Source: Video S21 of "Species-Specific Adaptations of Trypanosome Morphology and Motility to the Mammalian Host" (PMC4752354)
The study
The authors use high-speed microscopy to compare the motility and cell shape of four livestock-infecting African trypanosomes (T. vivax, T. brucei, T. evansi, T. congolense) in blood, in media of different viscosity and among artificial obstacles. Trypanosomes are single-celled parasites with one flagellum attached along the cell body.

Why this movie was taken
It is part of the pillar-array experiments, where PDMS pillars about the size of red blood cells stand in for the crowded surroundings of blood. Live T. vivax strain IL 2136, purified from infected mouse blood, were put in buffer onto a mixed array of alternating 8 and 12 µm pillars with 5 µm spacing. The frames are a greyscale overview without fluorescent markers; the large and small round objects are the pillars. Single panel. The methods give 500 frames per second for recording; the playback speed of this file is not stated, and no clock or scale bar is visible. Many frames are repeats (about 65 of 159 are distinct).

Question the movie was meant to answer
How, if at all, do T. vivax cells move among pillars of two different sizes?

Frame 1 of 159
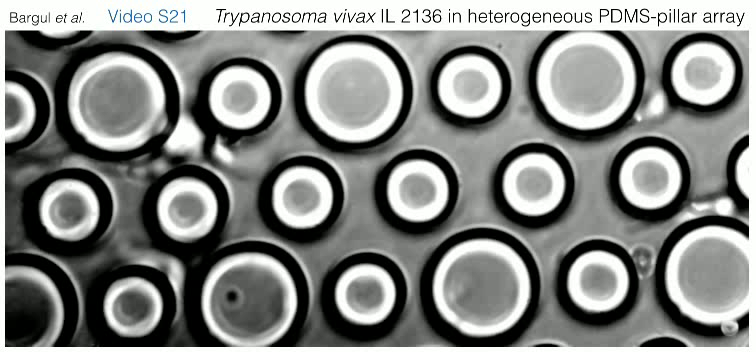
The system is a bloodstream trypanosome, *T. vivax*, placed in an artificial version of crowded blood. Each cell is a slender, flexible body, typically about 20 µm long, stiffened by a corset of microtubules beneath its membrane. One flagellum runs attached along it, its axoneme braced by a paraflagellar rod. In trypanosomes generally, dynein-driven waves travelling from flagellar tip to base deform the whole body and pull the cell forward, flagellar end first; waves from base to tip can reverse or reorient it. At this scale viscosity dominates and inertia is negligible, so progress stops almost as soon as beating does. In *T. brucei*, obstacles spaced like blood cells can give the body something to push against and speed it up. Here, alternating 8 and 12 µm pillars with 5 µm gaps test whether *T. vivax* can thread an irregular maze, or is trapped or deflected by it.

At this instant most of the lanes are open, and no cell can be identified with certainty. A pale, curved band hugging a small pillar in the close-up, and blurred material in the gaps above it, could be trypanosomes bent between pillars, but could equally be residue from the blood preparation or flaws in the array. One still frame cannot show beating or direction; movement will have to separate these.

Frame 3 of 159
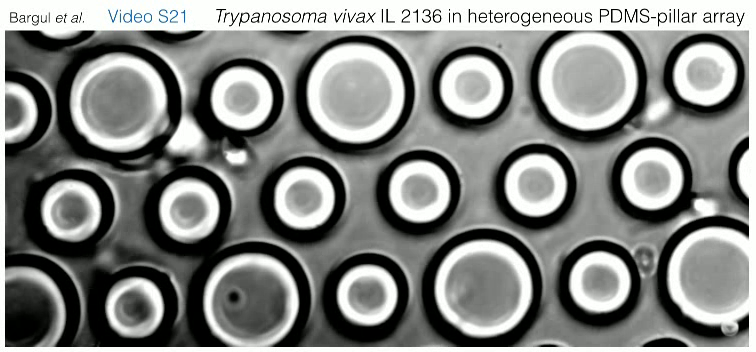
At least four slender bodies are now moving actively, so live *T. vivax* are present and the pale band is better read as a cell than as residue or an array flaw. That cell loses its grip on the small pillar: its band thins against the pillar wall, then is gone, leaving only a blurred patch on the pillar's far side. It probably slid around the pillar, though it could have left through the narrow gap or out of focus. A fainter, thinner body lies along the underside of the left-hand large pillar and slips one or two micrometres toward the gap beyond it, the only steady advance so far.

Two other cells flex without travelling. Beneath a small upper pillar, one swings a long end into the open lane and then draws back to a compact shape; beside the large pillar at the right, another goes from stretched out to bent upright to compact. Bending this quick and reversible fits flagellar waves deforming the whole body, since fluid drift would carry a cell along rather than fold it. Staying put suggests that part of each body is caught or adhering. The bright triangular mass between pillars does not change, so it is more likely residue than beating cells.

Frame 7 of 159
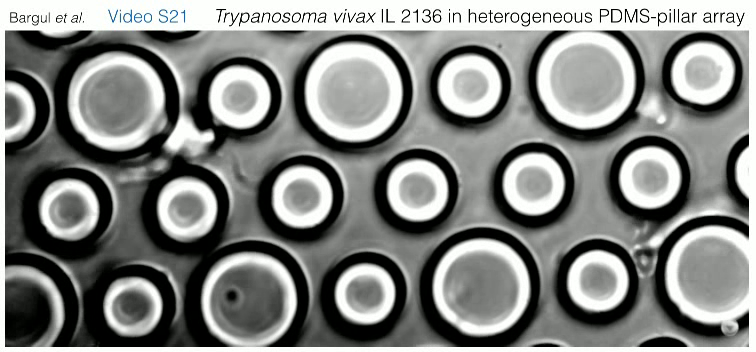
One *T. vivax* cell is now swimming while its neighbours beat in place. The thin body beneath the left-hand large pillar draws its rear roughly 10 µm along the pillar's underside, while a faint, wavy end comes out into the lane beyond the triangular mass. Rear and front together span about 15 µm, plausible for one trypanosome whose middle is hidden by the mass, with the thin, presumably flagellar end leading. That is what tip-to-base waves pulling the body would produce, although the beat direction itself cannot be resolved.

At the right, the compact cell in the narrow gap between a small and a large pillar stretches along the large pillar's wall and slides around its curve, its bright part shifting about 6 µm until it lies beside a small round body. The wall probably guides its bending; whether it pushes off the PDMS cannot be seen. Its neighbour, higher up beside another large pillar, keeps folding without leaving.

The cell beneath the small upper pillar arches, then folds back against the triangular mass. That overlap changes the mass's apparent outline, not the mass itself, which fits inert residue with a cell caught beside it. The blurred cell at the lower left slides down between its small pillar and the next large one and fades out of focus.

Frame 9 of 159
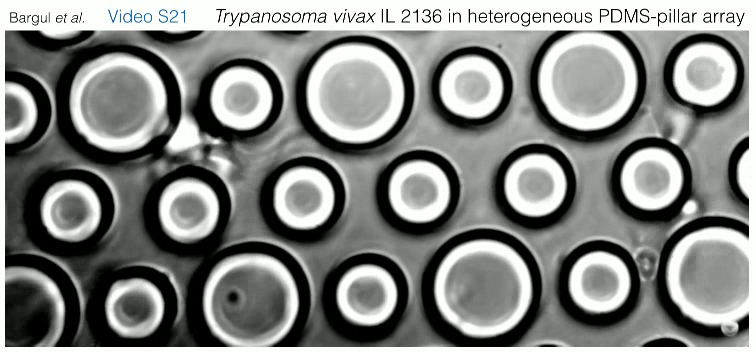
The swimming *T. vivax* cell pushes its thin front into the lane beyond the triangular mass. That front first curves down toward the next small pillar, then swings up toward the second large pillar, while the rear is drawn about 5 µm along behind it. A sideways sweep of several micrometres suits a beating flagellar tip: in *T. brucei* swimming among pillars the free tip swings about 3.3 µm to either side (PMC3499580), enough to reach the walls of a lane this narrow. Contact cannot be confirmed here.

The right-hand cell reverses its excursion. Its bright part leaves the round body and moves back up the gap to the small pillar's flank, about 5 µm, so sliding along the wall has brought it no net progress. The round body stays put and is separate from it.

The higher cell, which had been folding in place, now reaches away from its large pillar and arches between the two neighbouring small ones. A fine strand still runs back toward the large pillar, so one end may be adhering while the beating flagellum swings the rest. The cell beside the triangular mass unfolds from it again, still local, in contrast to the swimmer passing behind it.

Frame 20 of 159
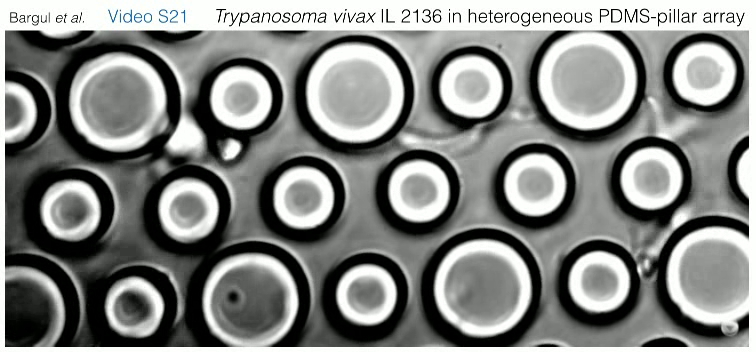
The swimming *T. vivax* cell now runs free of its neighbours through the maze. Its single slender, rippling body clears the triangular mass, runs beneath the second large pillar, passes under the next small one and brings its thin front to the flank of the third large pillar. Front and rear both advance roughly 25 µm, more than a body length, and once in the open the cell measures close to 20 µm. A faint, thin end leads throughout, as expected if tip-to-base flagellar waves pull it. Its shallow bends fit the irregular gaps without a visible stop, though pillar contact and any boost from it remain unproven.

The right-hand cell stays on its small pillar's flank, then slides back down the gap until its bright part lies against the round body, whose outline seems to change where the two overlap; by the end it is partly drawn up again. It thus shuttles along the same wall rather than crossing the array. The cell above it bunches up, then stretches and bends again, while the one beside the triangular mass reaches out, curls and compacts. Both stay local despite vigorous beating, so anchorage, rather than lack of flagellar activity, probably limits them.

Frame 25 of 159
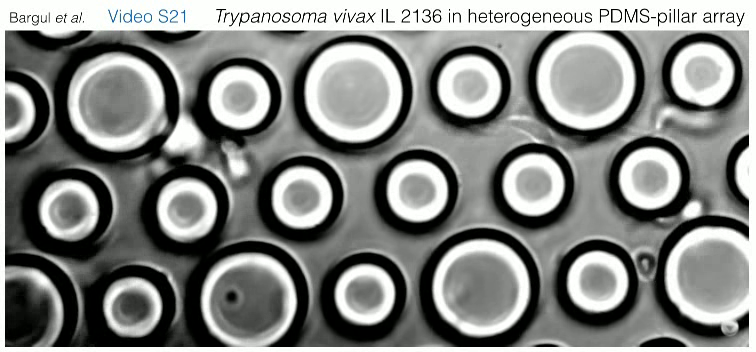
The free *T. vivax* cell keeps swimming through the irregular lane, while its neighbours beat without leaving. Its rippling body leaves the second large pillar, passes below the small one and runs beneath the third large pillar, advancing roughly 9–12 µm in the same direction without a visible stop. Bends persist along the body as it travels, as expected when flagellar waves deform and propel the whole cell; wall contact is still unclear.

The lower right cell is not tethered to the round body. Its thin part straightens toward that body, then leaves it and curls beneath the small pillar, while its bright, blunt end sits in the gap above. That end, probably the thick posterior, barely moves in the later frames, but it lay beside the round body shortly before, so any hold on it is loose.

The cell above straightens, folds into a hairpin, then opens into a hook beneath the corner pillar. The cell by the triangular mass lengthens slightly. At the lower left, the blurred cell shows itself again over the top of its small pillar and then slips back toward the large one, so it too has stayed near the same obstacle. None clearly escapes, so flexing alone does not ensure progress.

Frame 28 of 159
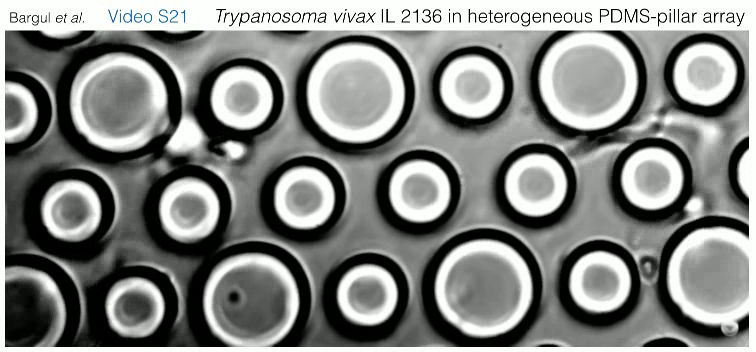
The free *T. vivax* cell keeps swimming through the irregular maze and now enters the narrow passage between the third large pillar and the small pillar below it. Judged from the pillar sizes, such gaps beside a large pillar are only about 3 µm wide, against nearly 5 µm between small ones. Its trailing part moves roughly 10 µm along beneath the large pillar, and its long, shallow-curved body follows the bend of the lane. That fits flagellar waves drawing a flexible cell through a gap wide enough for its slender body; it passes very close to the walls, but whether it pushes off them cannot be seen.

Its front now overlaps the cell beneath the corner pillar. That resident cell had straightened, with a bright, blunt end, and then appears bent around, one arm hanging beside the small pillar. The crossing hides which end belongs to which cell, so a collision is only possible.

The lower right cell briefly stretches its thin part along the large pillar toward the round body, then withdraws it while its blunt end stays put, consistent with a loose hold there. The cell by the triangular mass curls toward the mass without leaving.

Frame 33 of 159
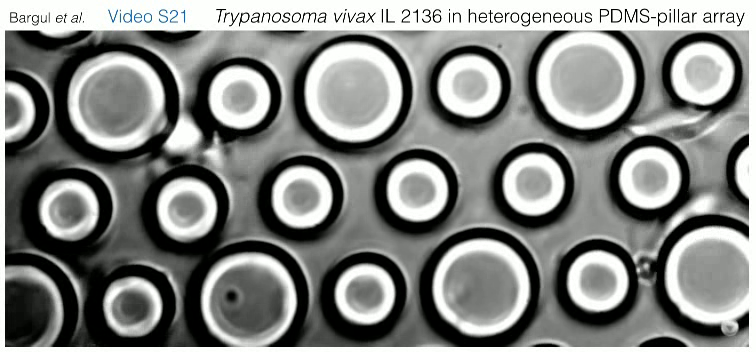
The free *T. vivax* cell squeezes on through the irregular maze, drawing its trailing part out from beneath the third large pillar and through the passage above the small one, roughly 10 µm farther. Its thin front strand already runs on past the corner pillar to the edge of the view. Its bends change shape as it goes, as expected if flagellar waves flex the body while pulling it.

The resident's hanging arm fades as the swimmer passes, and the two cells come to lie almost parallel across the gap. The upper, paler body, whose bright end stays beside the large pillar, is probably the resident; the darker, thicker body below it, joined to the strand ahead, is probably the swimmer, which therefore need not have stalled. The resident may have been pushed or carried into line, or may have straightened by itself, since it also flexes alone.

The lower right cell stretches diagonally through its gap, shifts against the large pillar, then bends down that wall to the round body, whose outline changes again. Its bright part also shifts several micrometres, so it is not firmly anchored; loose adhesion or repeated snagging fits better. The cell by the triangular mass uncurls into a short, downward hook but stays put.

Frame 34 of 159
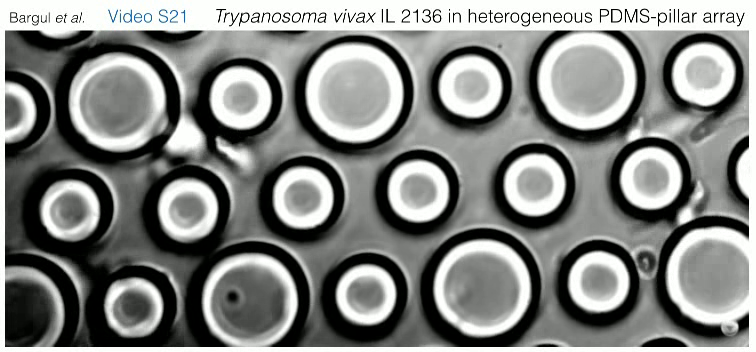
The *T. vivax* swimmer is coming out of the narrow passage. A dark, blunt-ended body now lies beneath the corner pillar, a few micrometres ahead of where the thick part of the swimmer lay, with a thin strand still running on before it. This is most likely the swimmer's posterior, drawn through last, as expected for a cell pulled flagellum first. The compact bright part with a thin tip, left in the gap beside the third large pillar, is probably the resident cell, whose bright end was already there; overlap a moment earlier leaves some doubt.

The lower right cell withdraws from the large pillar's wall and bunches into a kinked shape against the small pillar. With that cell gone, the round body shows a clear oval outline in the same place, so its earlier outline changes were probably overlap rather than its own movement.

The cell by the triangular mass swings its short hook outward into the lane but still gains no ground, consistent with beating against an anchor.

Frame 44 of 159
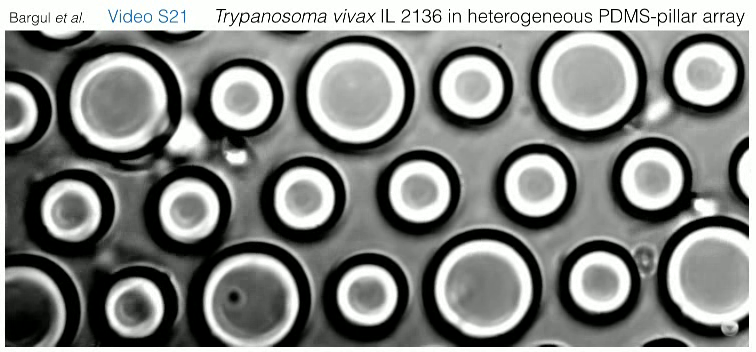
The *T. vivax* swimmer leaves the view first. Its dark, blunt rear moves on past the corner pillar until only faint lines remain at the edge, so it has passed between large and small pillars without being trapped. The resident cell stays behind and stretches across the passage, its bright end dipping into the gap between the third large pillar and the small one.

Every cell then changes pose at once, and the arrangement seen at the start returns: a slender body beneath the upper left large pillar, a band hugging the flank of the lower left small pillar, a compact cell by the corner pillar. The cells then repeat their opening movements pose for pose, so the recording has most likely restarted. The slender upper left body is therefore the same swimmer at the start of its run, not a follower.

The lower left cell must be read on each side of that break. Before it, a blurred body rises from the gap beside the lower left large pillar; after it, the same cell hugs the small pillar's far flank and slides back over its top toward the large one. It lingers around one pillar and is not a second traveller. The lower right cell stretches along the large pillar, then bunches a few micrometres around it, and the cell beside the triangular mass curls, extends and curls again.

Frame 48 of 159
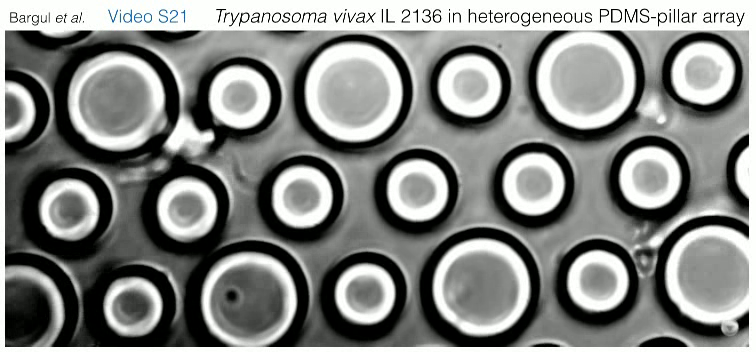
These are the same *T. vivax* cells in the same movements as near the start: the poses correspond one for one with frames 3–7, so this is a replay and not a second swimmer. The swimmer beneath the upper left large pillar draws its rear some 10 µm along the underside toward the triangular mass while its faint, wavy front appears in the lane beyond. Rear and front together span about 15 µm, plausible for one trypanosome pulled by its flagellar waves through the narrow passage. The middle is obscured by the mass and the cell beside it.

The cell beside the mass reaches outward, arches, then folds back so its bright end merges with the mass. Such a full recoil suggests one anchored end.

The lower right cell slides from its compact pose along the large pillar and stretches down to the round body. As before, the pillar wall guides its bending; because the stretch is replayed, it does not count as a further excursion. The cell beneath the corner pillar swings and re-bunches, and the lower left cell slides down between its small pillar and the large one and fades.

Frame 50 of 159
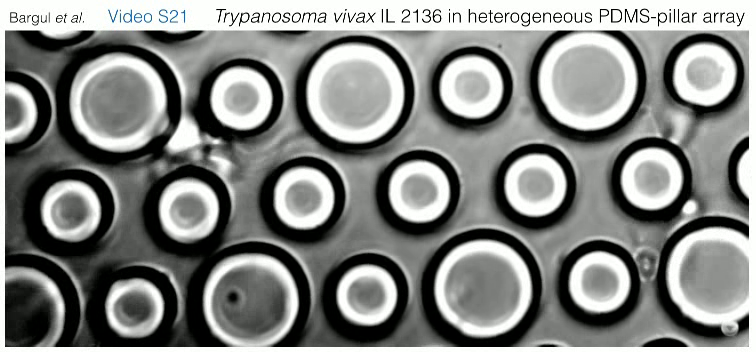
The replay continues, matching frames 7–9, and shows again how the *T. vivax* swimmer starts through the narrow passage. Its rear leaves the underside of the upper left large pillar, about 5 µm on, while its faint front swings from the next small pillar up toward the second large pillar. Front and rear moving together fit one continuous cell drawn along by its flagellar waves, although the triangular mass and the cell beside it still overlap its middle. The bright segments between the mass and the small pillar below belong at least partly to that neighbour, which is unfolding from the mass.

The lower right cell again pulls away from the round body, which stays put, and its bright part slides up the gap to the small pillar's flank. There it looks like a compact spot, perhaps because the body is tilted end-on. The upper right cell opens from its bunched pose into a loop bridging the corner pillar and the small pillar beneath, with a thin strand toward the large pillar. Both keep beating locally, without clear escape, but nothing here is independent of the first showing.

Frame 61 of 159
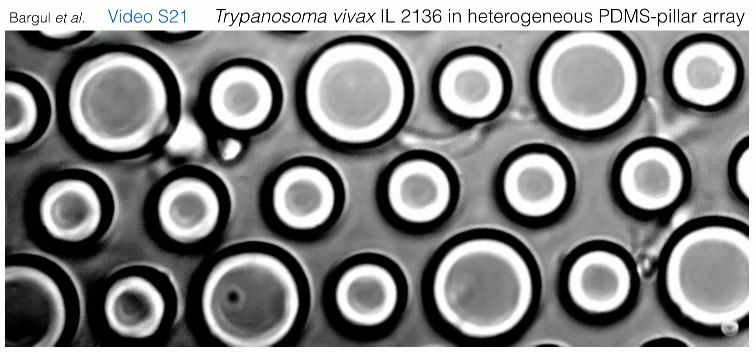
The *T. vivax* swimmer crosses the mixed maze, in a replay of frames 9–20. Its faint front passes under the second large pillar, and the rippling body follows without a visible stop, until it spans the underside of the next small pillar and its front nears the third large pillar, roughly 25 µm on. Several shallow bends travel with it, as expected of flagellar waves pulling a flexible body along the curved walls, though whether it pushes on the pillars remains unresolved. Because this is the same passage again, it does not show that cells share a preferred lane.

The cell by the triangular mass stays behind, looping, reaching out and ending compact under the small pillar. Now that the swimmer has moved clear, the two are plainly separate cells.

The lower right cell again slides down to the round body and then draws partly back up the gap, without net gain. Beneath the corner pillar, a bunched body opens into a broad arc and then a V, either one folded cell or two overlapping ones.

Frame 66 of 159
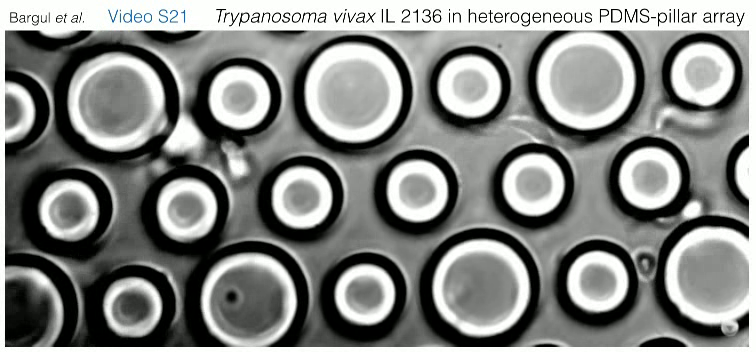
The *T. vivax* swimmer, still in the replayed passage (frames 20–25), keeps crossing the mixed maze without a visible stop. Its rear passes the small pillar after the second large one, advancing roughly 9–12 µm, and its faint, rippling body now runs into the narrow passage beneath the third large pillar. The moving bends fit flagellar propulsion, and the step between pillar sizes does not halt it, though its front is hard to separate from that wall.

Ahead of it, the V beneath the corner pillar straightens into a rod, doubles into a hairpin, then bends along that pillar's underside. One folded cell now fits better than two overlapping ones.

The lower right cell withdraws its thin part from the round body and curls it beneath the small pillar, while its bright end settles in the gap, again favouring a loose hold there. The cell by the triangular mass stretches a few micrometres into the lane without leaving. At the lower left, a blurred body arches over the small pillar's top and slips back toward the large one; it is probably the cell that began on that pillar, so it has lingered there rather than passed through.

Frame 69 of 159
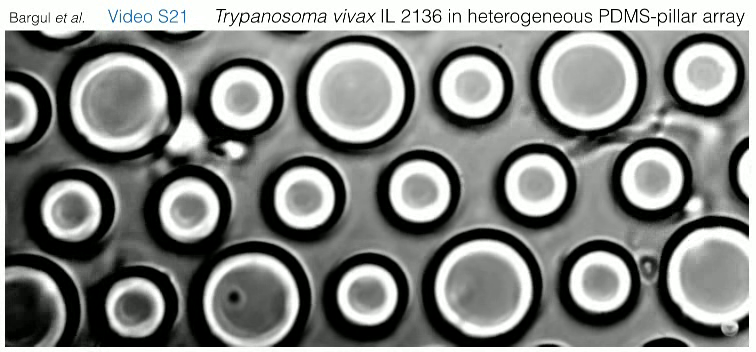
The *T. vivax* swimmer passes beneath the third large pillar and reaches the resident cell by the corner pillar, repeating frames 25–28. Its trailing part advances roughly 10 µm, and its body bends along the space between the large pillar and the small ones below. A flexible body drawn by flagellar waves probably fits this constriction by bending with it; contact with the walls cannot be resolved.

The resident cell first straightens, with a bright, blunt end pointing away from the swimmer, then appears bent, with one arm hanging beside the small pillar. That could mean a nudge from the passing cell, but it also flexes alone, and the overlap again hides which end belongs to whom. Seeing the same response again adds no support, because it is the same encounter.

The lower right cell flicks its thin part down the large pillar's wall nearly to the round body and pulls it back, its blunt end staying in the gap. The cell by the triangular mass folds up against the small pillar, still held locally.

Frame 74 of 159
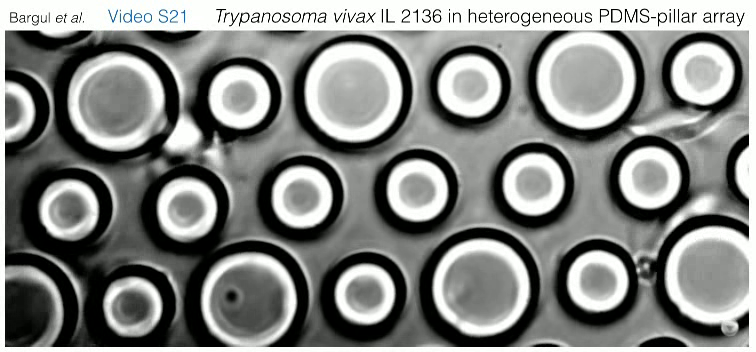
The *T. vivax* swimmer threads the passage between the third large pillar and the small pillar below it, as in frames 28–33. Its trailing part advances roughly 10 µm, so the narrowing does not trap it. The resident's hanging arm fades, and two undulating bodies then lie almost parallel across the passage, with a thin strand running on toward the next gap. The darker body joined to that strand is probably the swimmer; the paler one, with its bright end held beside the large pillar, is probably the resident. The confined space, a passing nudge or the resident's own beating could align the cells, and one encounter shown twice cannot distinguish these.

The lower right cell turns along the large pillar's upper wall, straightens diagonally, then bends down toward the round body, whose outline changes, probably through overlap. Its bright end swings but returns close to its starting level, consistent with a loose hold. The cell by the triangular mass draws in, curls, then shortens to a thin spike, still local.

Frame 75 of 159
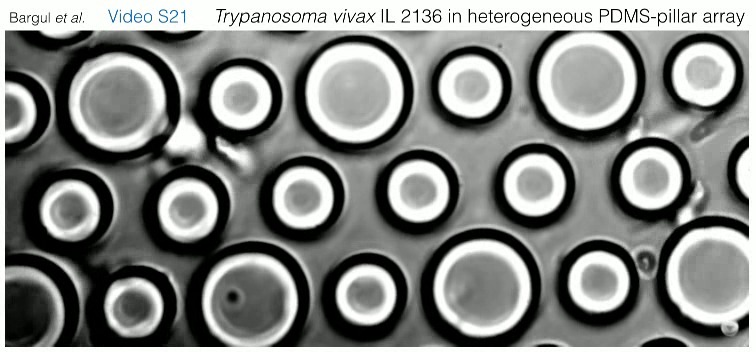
The *T. vivax* swimmer's blunt rear emerges beneath the corner pillar, exactly as at frame 34. The two nearly parallel bodies separate into a dark, blunt-ended one ahead, with a thin strand leading it, and a bright part with a thin tip that stays in the gap beside the third large pillar. The first is probably the swimmer, its thick posterior passing last; the second is probably the resident, which has refolded without going anywhere.

The lower right cell bunches from its stretch along the large pillar into a kink against the small one, and the cell by the triangular mass swings outward. Such rapid refolding fits flagellar bending of flexible bodies. Every pose matches the earlier showing 41 frames before, so the passage, the crossing and these local movements are each a single event seen again. They cannot show that cells choose a common lane or that passing swimmers repeatedly nudge the resident.

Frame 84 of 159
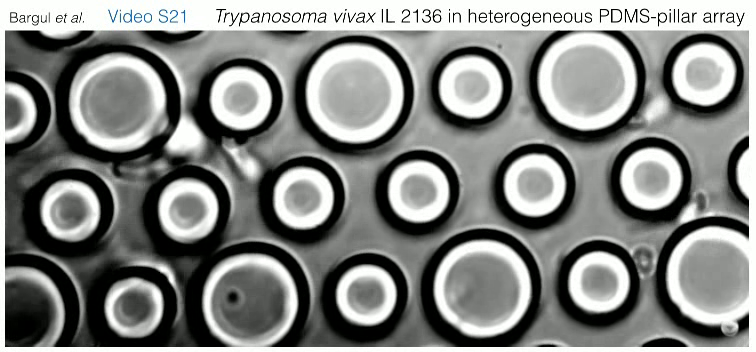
The *T. vivax* swimmer gets clear of the constriction, in the last part of the replayed run. Its rear is reduced to faint lines at the edge of the view beyond the corner pillar, as expected once a flexible body has been pulled through by its flagellum; what it does next lies outside the view. The long, blurred body across the passage, with a small bright spot at the small pillar's flank, is probably the resident, stretched but still in place.

All cells then change at once: the resident is compact again, a band hugs the lower left small pillar, and a slender body lies beneath the upper left large pillar. The run has restarted again. The cells hold these poses for a few frames, so nothing biological should be read into the jump or the pause.

After that, the swimmer lies beneath the upper left large pillar as at the start, the lower right cell folds from the large pillar into its gap, and the cell by the triangular mass reaches outward, still local.

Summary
*T. vivax* is a slender, flexible cell. In trypanosomes generally, waves of its attached flagellum bend and pull the whole body, and without inertia it advances only while beating.

Here, one cell crosses the mixed array while at least four others beat without leaving. The swimmer starts beneath the left-hand large pillar, emerges into the next lane by frame 7, has passed beneath the second large pillar and reached the third by frame 20, and threads the passage beyond it in frames 25–34. Its thin end leads and its blunt rear passes last, reaching the edge of the view by frame 37. Judged from pillar size, the rear covers roughly 75 µm, nearly four body lengths, with shallow bends along the body.

The cells by the triangular mass, in the lower right gap, beneath the corner pillar and, out of focus, around the lower left small pillar fold, stretch and recoil locally, probably caught or loosely adhering. The run is then shown again: it restarts between frames 37 and 38 and repeats every 41 frames or so, nearly four times in all. Everything after frame 37 is therefore one event seen again. Real durations and speeds cannot be given because the playback rate is unknown.

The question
Partly. At least one *T. vivax* cell moves through pillars of both sizes, keeping the same general direction and bending along the irregular lane without a visible lasting stop (frames 3–37). The gaps it threads beside large pillars are only about 3 µm wide, against nearly 5 µm between small ones, so neither the mixed sizes nor the narrow gaps prevent passage. Other cells beat vigorously but stay local (frames 1–37), so beating alone does not ensure progress.

The movie does not show whether cells push off the pillars, whether pillars speed or slow them, or whether pillar size matters. There is one swimmer, no pillar-free comparison and no time scale. In the same study's uniform-array movie, swimmers run along straight channels between pillar rows and other cells also stay local, but without matched timing the two cannot be compared for speed. The swimmer moves more than 2 µm between most successive distinct images and its beat cannot be followed, so wave direction is inferred from the leading thin end.

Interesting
1. The lower right cell's blunt end sits in its gap while its thin part swings (frames 23–28), yet over the run its bright part shuttles about 10 µm along the large pillar's wall, down to the round body and back (frames 3–9 and 17–24). Weak, slipping attachment, snagging or repeated beat reversal could each do this. The shuttling is clear, the cause is not. Label the flagellum and kinetoplast, and compare bare with non-stick pillars.

2. The swimmer carries several shallow bends, while the corner cell folds into a hairpin (frames 20–25). This could reflect different beating modes, or the same beat in a free and a held cell. In *T. brucei*, reversed, base-to-tip beats produce hook-like folds (PMC3499580), which may apply here. The shapes are clear, the cause is not. Trace flagellar waves at full frame rate before and after freeing held cells with an optical trap.

3. The corner cell's hanging arm fades as the swimmer passes, and the two bodies lie almost parallel (frames 28–33). This could be a nudge or hydrodynamic alignment, but confidence is low: it is one encounter, with overlap, and the cell also flexes alone. Film many crossings of differently labelled cells in three dimensions and compare with isolated residents.

